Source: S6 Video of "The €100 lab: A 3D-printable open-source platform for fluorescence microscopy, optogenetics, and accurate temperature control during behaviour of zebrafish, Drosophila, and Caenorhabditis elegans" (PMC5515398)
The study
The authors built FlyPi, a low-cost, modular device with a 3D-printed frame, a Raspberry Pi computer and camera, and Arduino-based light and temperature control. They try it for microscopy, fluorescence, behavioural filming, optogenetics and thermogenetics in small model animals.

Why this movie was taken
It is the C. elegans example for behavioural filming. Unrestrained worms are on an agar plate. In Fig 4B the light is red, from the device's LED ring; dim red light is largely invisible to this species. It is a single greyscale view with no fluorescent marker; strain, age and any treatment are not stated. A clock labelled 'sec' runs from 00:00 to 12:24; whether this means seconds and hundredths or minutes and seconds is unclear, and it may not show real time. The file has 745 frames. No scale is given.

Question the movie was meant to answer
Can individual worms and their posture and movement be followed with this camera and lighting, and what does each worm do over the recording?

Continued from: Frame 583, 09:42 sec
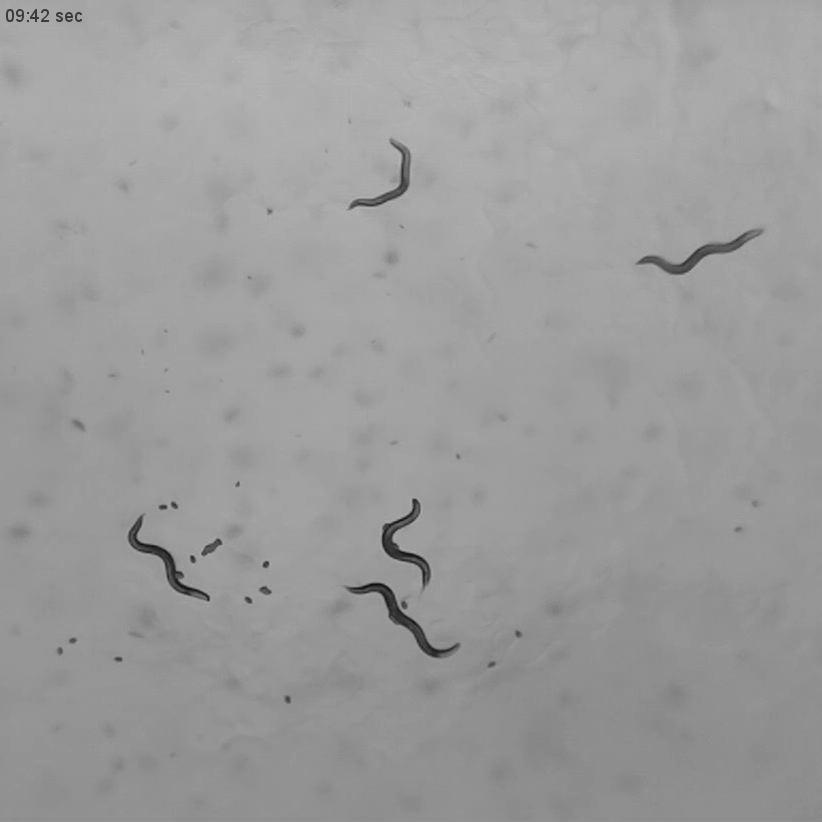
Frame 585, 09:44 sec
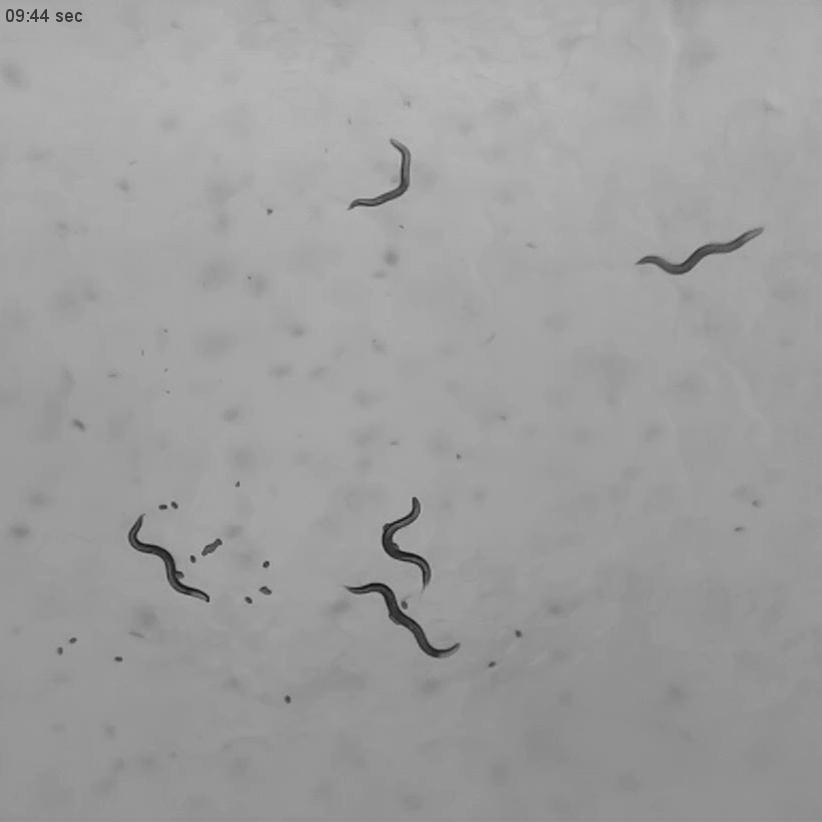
None of the five worms visibly changes its behaviour over this interval: each holds its bends, and no contraction wave advances along a body. The middle worm keeps the upward head bend in front of its deep curve, still threaded past the same eggs. Its head tip may sit a hair higher, but the difference is no larger than the blur, so I still cannot say whether this bend will feed a forward wave or is only exploratory. The upper worm keeps its broadened arm-tip bend, and the leftmost, lowest and far-right worms stay parked beside the same marks.

This stillness says more about sampling than about the animals. If the clock counts sixtieths, only about a thirtieth of a second has passed, a small fraction of a typical crawling cycle, so even an active crawler would look frozen. A true two-second gap would instead require all five to be nearly motionless together.

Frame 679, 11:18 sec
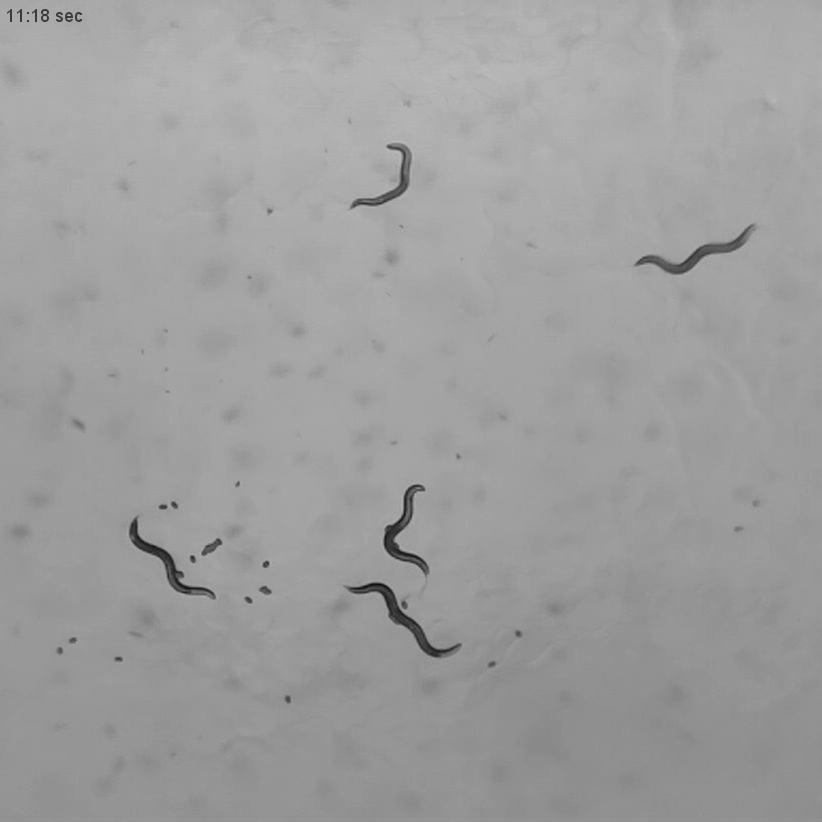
The middle worm is crawling forward again, and its head bends now alternate as the body advances. Its head tip first leans toward the leftmost worm, straightens while extending away from the eggs, then hooks to the opposite side, as its tail is drawn in by about a tenth of a body length. The body slides past the same eggs, so head motor neurons are probably seeding new bends that pass tailward. This answers my earlier doubt: the previous upward bend fed a forward run rather than only a search. The withdrawing tail uncovers a pale line behind it, which again fits a groove.

The leftmost worm switches direction. It backs up a few percent farther until about 10:30, its head sweeping from a downward hook to an upturned position; then its head extends and its tail end is drawn in past the fixed egg, a slow forward crawl of about 8% of its length. The end of its reversal thus leads into forward movement, as in the middle worm but later.

The upper worm repeatedly flexes its short arm and edges forward by about 1 to 2%, and the lowest opens and re-forms its head bend with its tail parked. The far-right worm curls its right end upward while its left end barely moves, favouring the right end as its head.

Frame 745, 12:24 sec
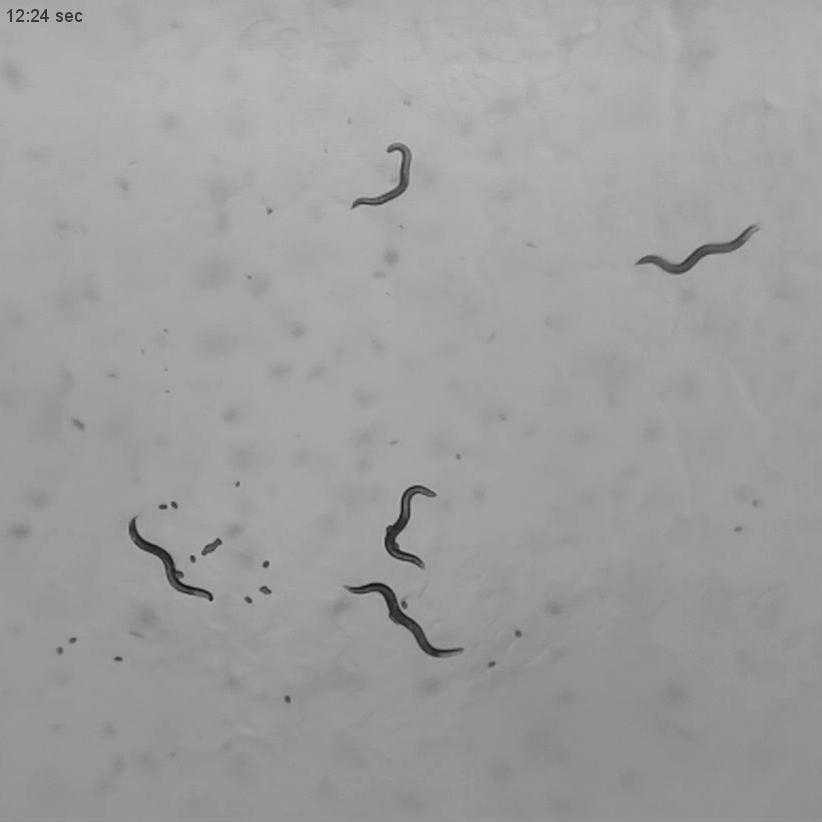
The middle worm continues its forward run, and the bend it made with its head is now becoming part of the crawling wave. Its head extends beyond the hook while the bend's crest stays nearly fixed on the agar, and its tail is drawn in by somewhat under a tenth of a body length. The neck is therefore threading into that bend, probably as B-type motor neurons and stretch feedback relay it tailward. Its tail is back almost where it lay at the start, but the body's overall tail-to-head axis has swung by about 80 degrees.

The other worms mostly move one end. The leftmost extends its presumed head, then hooks it downward; the lowest slightly straightens its head, and the upper deepens its arm-tip hook, all without clear travel. The far-right worm flexes and re-extends its right end while the left stays parked, again favouring a right-hand head.

The clock has advanced one count per frame in base 60, so its reading alone cannot separate sixtieths from minutes and seconds. The middle worm's opposite head bends lie roughly 80 counts apart, which in sixtieths gives a cycle of nearly three seconds, close to ordinary crawling (mean about 0.47 Hz in one study, PMC7986531). True speeds still depend on the unstated frame rate. Reversal, head searching and forward crawling can be followed worm by worm; polarity is least secure in the far-right worm, whose head end is out of focus.

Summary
*C. elegans* crawls by passing alternating dorsal and ventral muscle contractions along the body. The water film on the agar resists sideways slip, so bends stay nearly fixed while the worm slides through them. In other work, separate circuits drive forward crawling and reversal (PMC5780044), and head muscles can search independently.

The five worms change too little to read before 00:10. By 01:32 the three lower worms have backed up by 7 to 13% of a body length, and by 03:06 the middle worm is parked and swinging its head. It then reverses by about half a body length (through 04:18 and 05:52), stops at about 06:50, and crawls forward by nearly as far until the end, with its head bends alternating (09:00–12:24).

The leftmost worm backs up in stages by about 0.3 body length until about 10:30, then moves forward slightly. The lowest reverses by about a tenth, recovers that distance by about 08:00, then only swings its head. The upper worm advances by about a tenth in all. The far-right worm edges forward until about 05:16, then backs up by about 15%. Later switches come at different times.

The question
Partly. All five worms stay separate and identifiable, and their bends can be traced throughout. Frames at 05:52, 09:42 and 12:24 show the middle worm's reversal and reorientation against fixed eggs, while the lowest worm's late head swings occur with its tail parked.

Polarity is inferred from taper and movement, and is least secure in the far-right worm. The first frames are soft and rescaled, so small displacements there are unreliable. The clock adds one count per frame in base 60; undulation rate favours sixtieths, but without a scale or frame rate, speeds cannot be given. The movie shows that dim red light permits tracking, but without a comparison it cannot show that worms ignore it.

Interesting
1. The middle worm changes heading after its long reversal (04:18–12:24) without a closed omega turn, its tail returning to its starting place while its body axis has swung by about 80 degrees. A shallow, head-steered turn may suffice. I am confident of the sequence, but not of the circuit. Curvature maps from many worms, with SMD or RIV neurons silenced, would test it.

2. The other four worms travel no more than about 0.3 body length in one direction while one end keeps bending (00:10–12:24). This could be dwelling, local search or low arousal, or simply a short recording: in sixtieths it lasts about twelve seconds. The pattern is clear, its cause unknown. Longer recordings with known frame rate, with and without food, plus serotonin or PDF signalling mutants, which shift worms between dwelling and roaming (PMC8660023), could separate these states.

3. Eggs lie around the three lower worms but not obviously around the upper two, and I saw none laid. The lower worms may have lingered and laid there, or the upper two may be younger. The association is visible, but maternity is a guess. Staging worms and eggs at higher magnification and filming from a clean plate would test it.

